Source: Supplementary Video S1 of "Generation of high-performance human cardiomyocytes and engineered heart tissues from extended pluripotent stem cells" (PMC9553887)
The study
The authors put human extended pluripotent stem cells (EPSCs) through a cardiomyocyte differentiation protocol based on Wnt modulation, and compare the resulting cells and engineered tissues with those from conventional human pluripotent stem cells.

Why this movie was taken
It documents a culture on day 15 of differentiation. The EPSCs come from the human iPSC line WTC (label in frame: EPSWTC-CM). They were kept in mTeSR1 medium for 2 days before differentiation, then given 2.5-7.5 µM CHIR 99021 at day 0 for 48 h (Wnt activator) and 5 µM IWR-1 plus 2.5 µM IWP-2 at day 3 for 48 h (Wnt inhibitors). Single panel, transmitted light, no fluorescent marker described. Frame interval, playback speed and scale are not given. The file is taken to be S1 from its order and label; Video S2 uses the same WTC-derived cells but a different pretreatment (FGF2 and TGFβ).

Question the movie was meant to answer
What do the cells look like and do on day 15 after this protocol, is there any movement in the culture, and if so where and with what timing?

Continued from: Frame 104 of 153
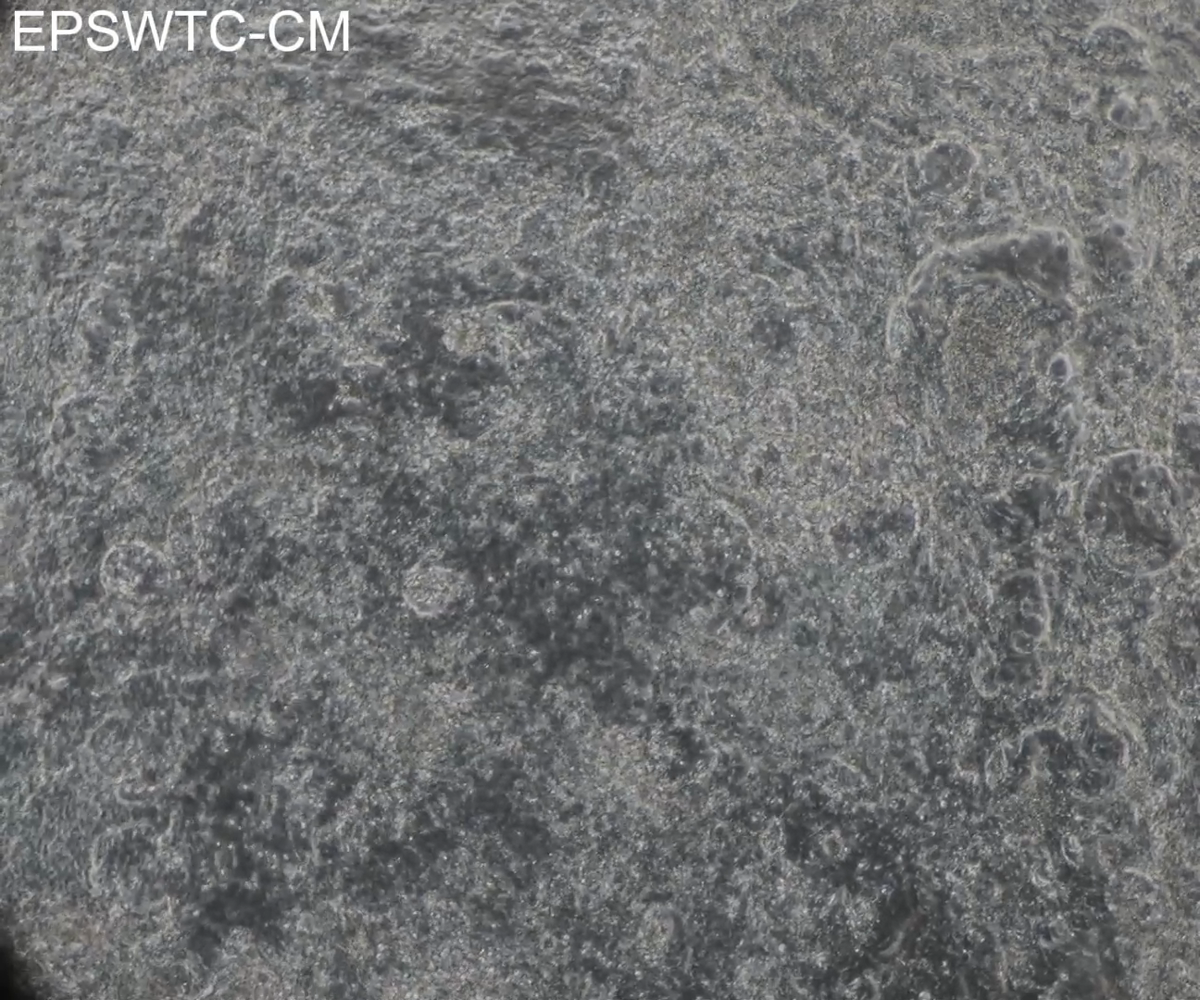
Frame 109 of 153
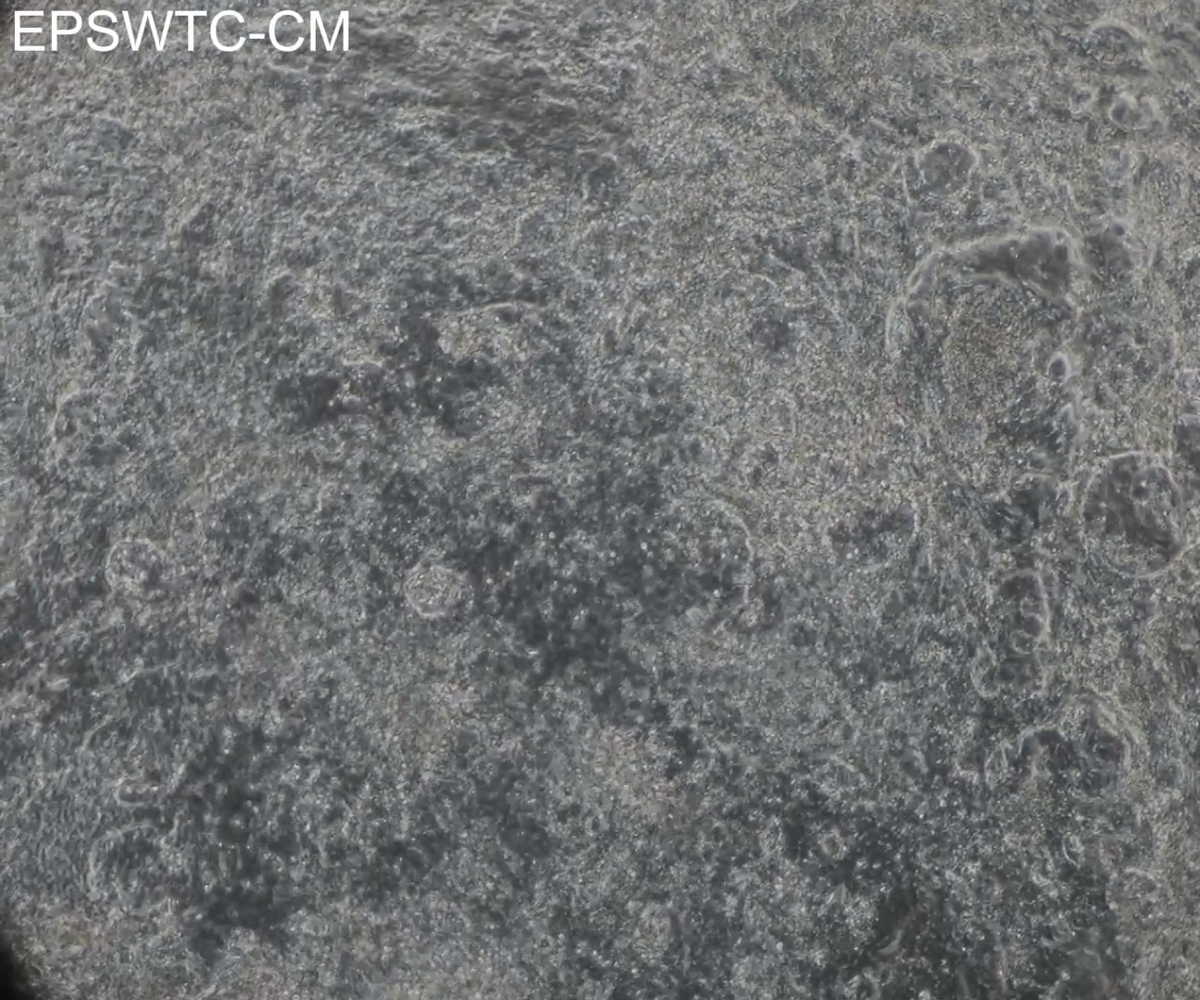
The fifth contraction travels from the vesicle to the cluster. The vesicle moves inward by about 7% of the cluster's width and its surroundings are most shortened near frame 106. The tissue between follows near frame 107. The cluster narrows by about 5%, stretches across that line and becomes round by frames 107 to 109, so the centre is contracting on time. In the last frame it also begins to move away from the vesicle.

Successive arrival at the fold, the vesicle and then the cluster repeats the order of every earlier beat. Passive drag could move these structures but would hardly make each one shorten by a similar amount in turn, so spread of excitation through coupled myocytes remains the better explanation.

Between frames 108 and 109 every region advances further than in any earlier step, as though a few images were missing from the recording. That sudden step should not be read as a faster contraction. The cysts hardly deform.

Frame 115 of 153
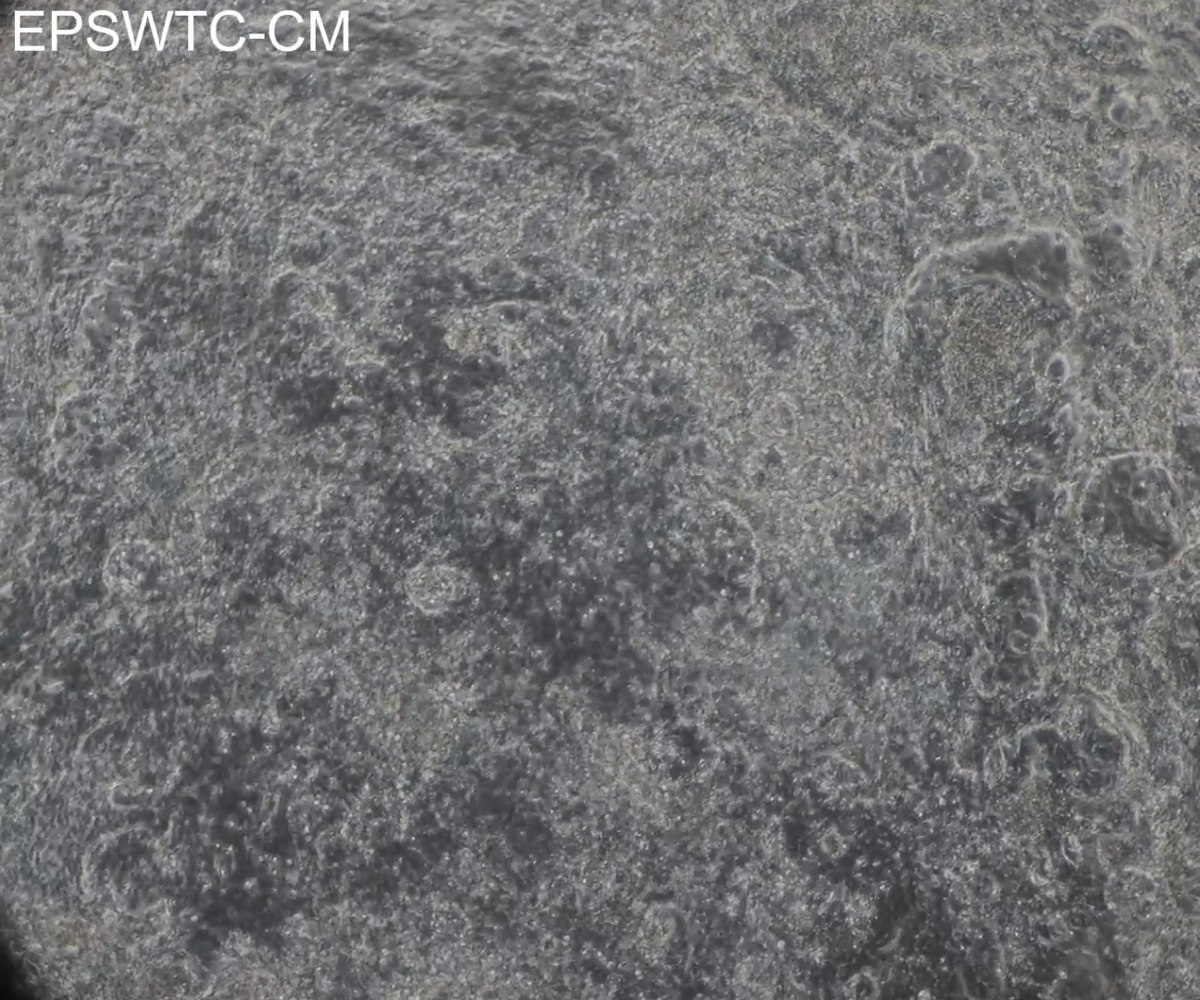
The fifth contraction sweeps through the dark area and the curved border at full strength. The cluster completes its move away from the vesicle by about frame 112 and lengthens again as its own tissue relaxes. The dark area is most shortened near frame 111 and the border near frame 113, after which the border swings toward the cysts and the patch beyond it begins to shrink. By frame 115 the cluster is already starting back, so the centre has passed its peak.

The cluster reaches the same displacement as in earlier beats, so this contraction is not weaker. Calcium release and recruitment of myocytes appear stable, as far as movement can show.

The wave seems to jump ahead here. All regions, including the relaxing ones, advance together by about five frames' worth between frames 108 and 112, so images are probably missing from the recording. Allowing for them, this beat follows the previous one by the usual 27 frames or so. The cysts remain nearly still.

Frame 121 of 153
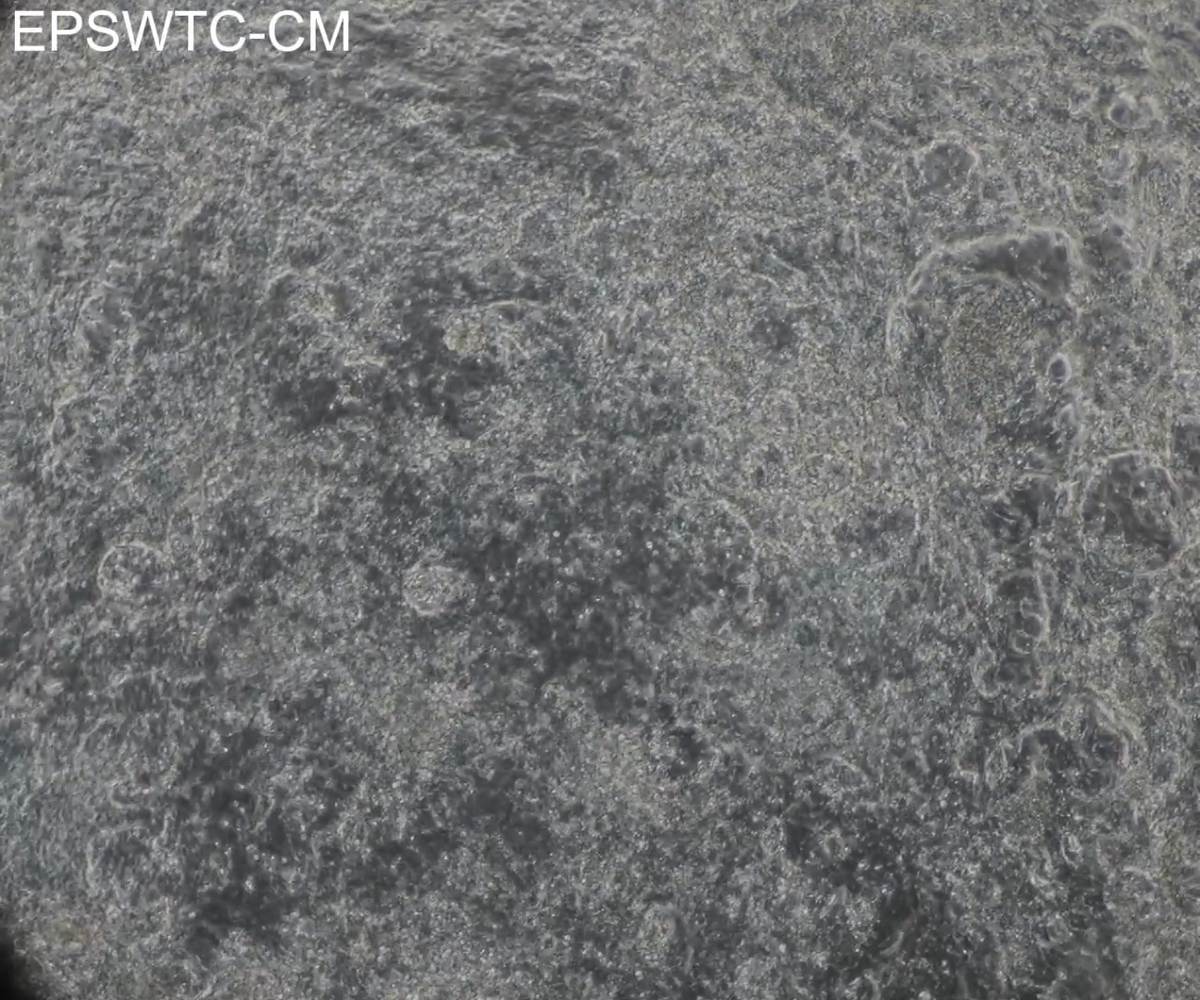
The fifth contraction reaches the tissue beyond the curved border while the centre relaxes and a sixth begins on the vesicle side. The patch beyond the border is most shortened near frame 118 and shrinks to about half its dark extent, and the border is carried toward the cysts before drifting back. The cluster returns toward the vesicle by about 5% of its width and stays elongated, as expected once calcium has been cleared from its tissue.

The vesicle slides outward and its rim is a full ring by the end, which marks rest in its own tissue. From about frame 119 the outermost tissue around the folded structure shortens sharply, so the fold's flattened curl belongs to a new contraction there. The vesicle's outward movement is probably a pull toward that tissue as well as recoil.

The two sides move in the same frames because one wave is leaving as the next enters. They need not be letting go together. The cysts again hardly deform.

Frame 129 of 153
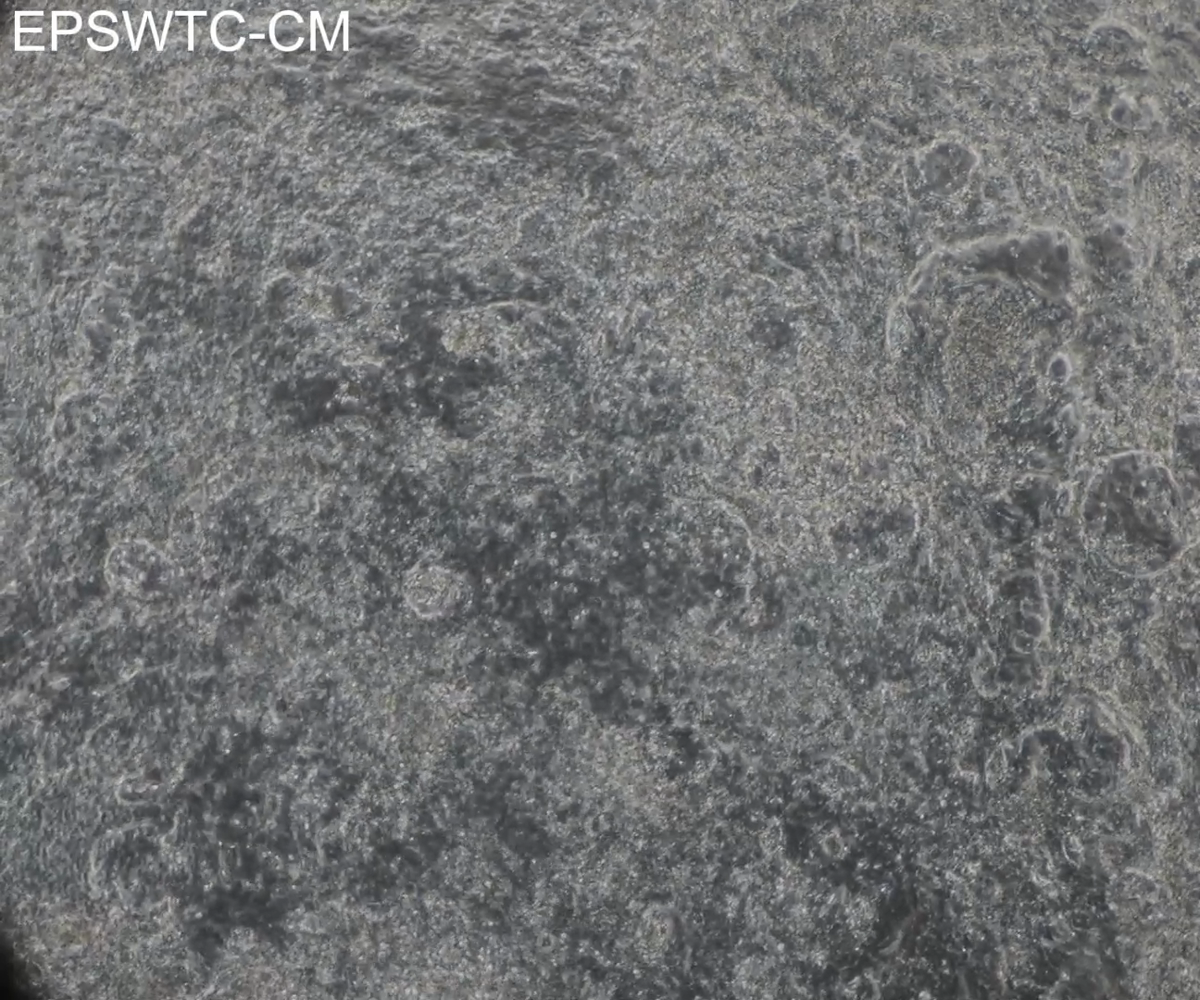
The sixth contraction moves inward from the vesicle side and is entering the centre. Tissue around the folded structure is most shortened near frame 123 and pulls the fold inward by about one seventh of the cluster's width. The vesicle follows from about frame 123, with its surroundings most shortened near frame 127, and the band between vesicle and cluster peaks near frame 129. The cluster narrows by about 5% and becomes round in the last frames while creeping slightly toward the vesicle. The centre has therefore begun to contract, and its roundness is the sign of it.

Beyond the curved border the patch regains its extent as the previous beat relaxes there.

The fold, the vesicle and the cluster have now shortened in the same order in every beat that has been seen to enter. That makes a regular source of excitation on this side, at or outside the visible area, probable. A single pacemaker group or a circulating wave would both do this, and movement cannot separate them. The cysts shift slightly with little deformation.

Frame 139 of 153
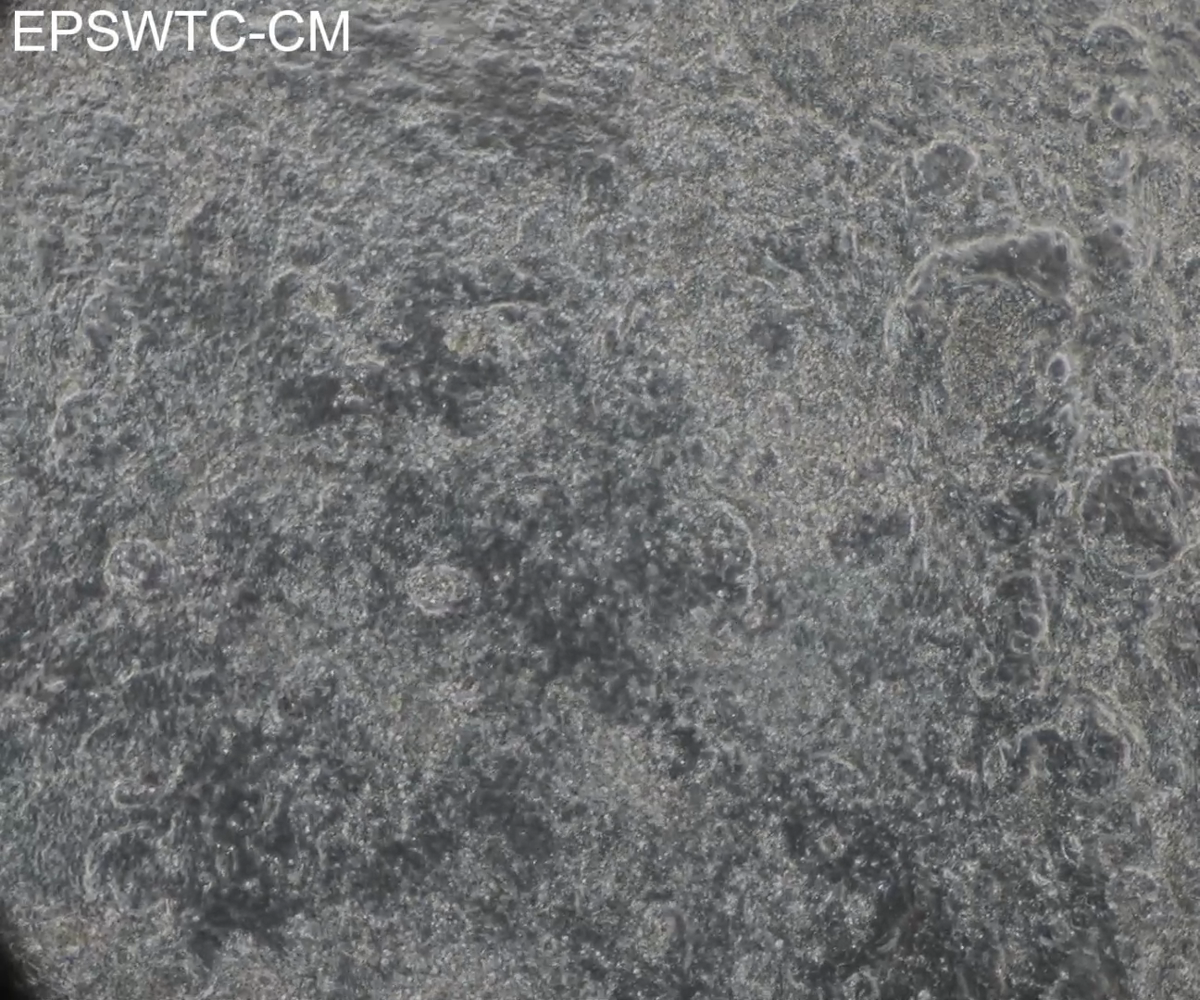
The sixth contraction crosses the centre. The cluster is roundest near frame 131, then moves away from the vesicle by about 8% of its width by frame 139 and lengthens again. The dark area is most shortened near frame 135 and draws cluster and curved border together. Shortening then moves to the border, which swings back toward the cysts by frame 139 and is close to its own peak. The patch beyond is pulled toward the border and is starting to contract.

The cluster is elongated at the end because the contraction has left it, while its displacement persists because tissue ahead is still pulling. Displacement and local contraction are therefore out of step, as a travelling wave requires.

On the vesicle side the folded structure slips outward as tension falls, and the vesicle moves little. The beat has the same strength and order as the others. Its interval looks a few frames short only because the recording skips images near frames 108 to 112. The cysts hardly deform.

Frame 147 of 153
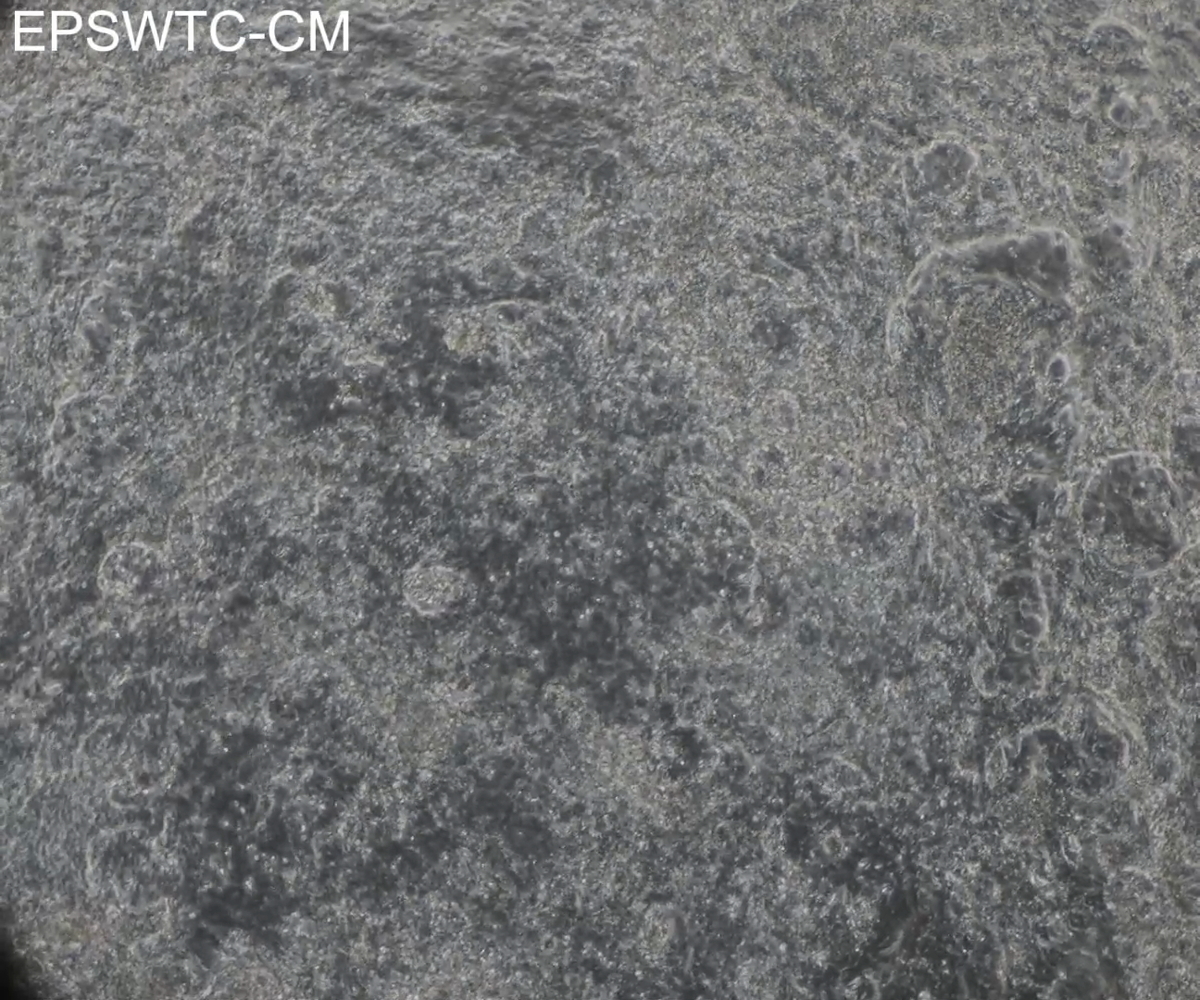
The sixth contraction passes into the patch beyond the curved border as the centre relaxes. The patch is most shortened near frame 144 and its dark extent falls to about half, so its shrinking and paling mark contraction there. The border is carried toward the cysts and then drifts back. The cluster returns toward the vesicle by about 5% of its width and stays elongated, its resting form, as stretched tissue recoils and calcium is presumably cleared.

The vesicle slides outward by a similar distance and its rim is a full circle by about frames 143 to 147. From about frame 144 the outermost tissue around the folded structure begins to shorten, so a seventh beat is already entering while the sixth is fading beyond the border. The vesicle is probably drawn outward by that new contraction.

The overlap repeats earlier beats and shows again that the wave takes most of a cycle to cross the sheet. The cysts, just past the contracting patch, stay nearly undeformed.

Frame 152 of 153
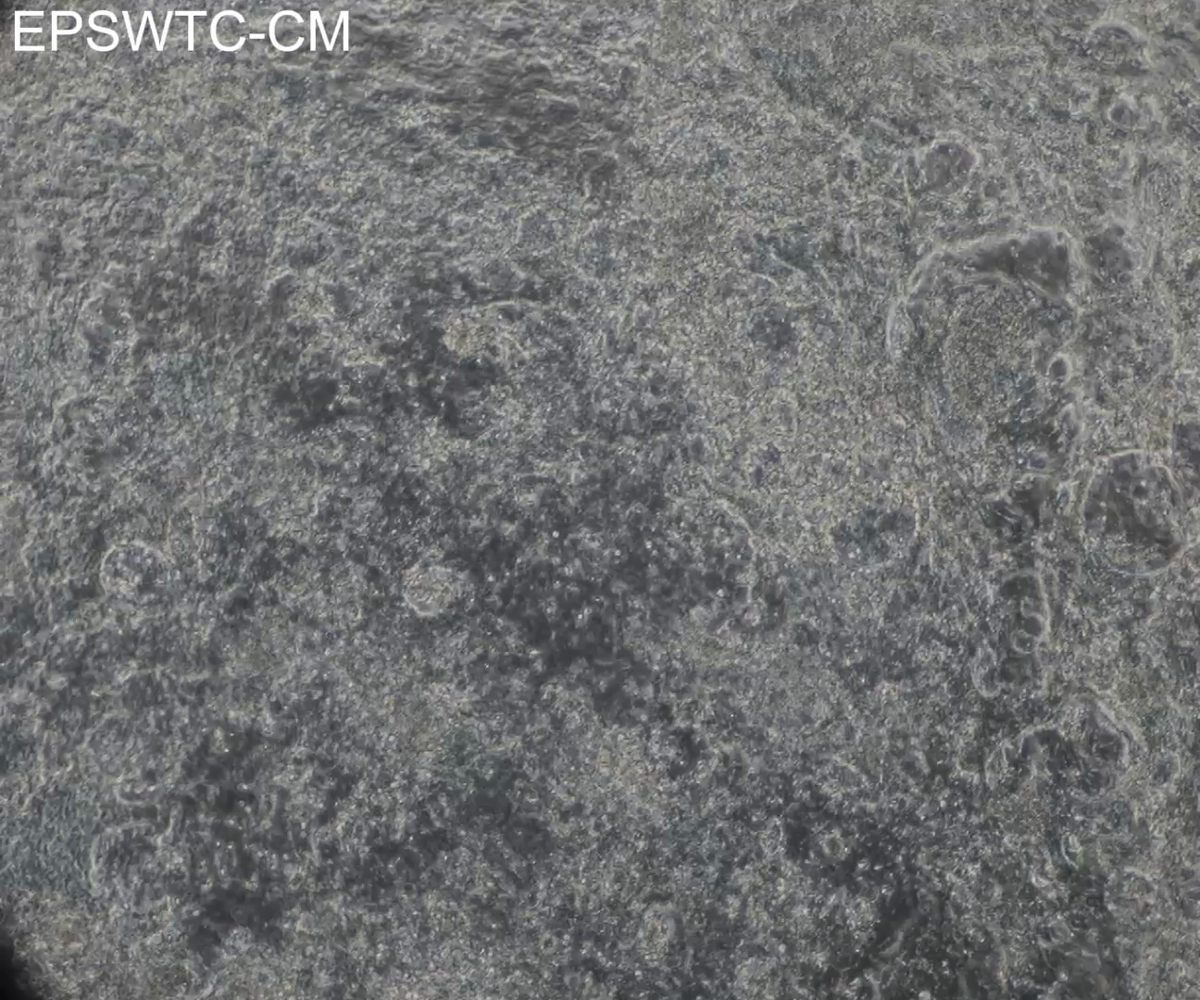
A seventh contraction is in progress on the vesicle side as the movie ends. The tissue around the folded structure is strongly shortened, and the fold moves inward by about a tenth of the cluster's width between frames 148 and 152. The vesicle begins to follow in the last few frames, and the cluster creeps slightly toward it while keeping its elongated resting shape, so the wave has not yet reached the centre. Beyond the curved border the patch relaxes and regains its extent.

Between frames 150 and 151 texture sharpens abruptly across the whole field, even around the still cysts. That is probably an image-encoding refresh, so sharpened outlines are not evidence of contraction. The movements of the fold and the vesicle and the recovery of the patch do not depend on it.

The sheet therefore has no moment of rest as a whole: some region is contracting throughout. The evidence supports spontaneous, regular beating that travels across the sheet, probably through coupled cardiomyocytes, though cell identity and the source of excitation remain unproven without markers.

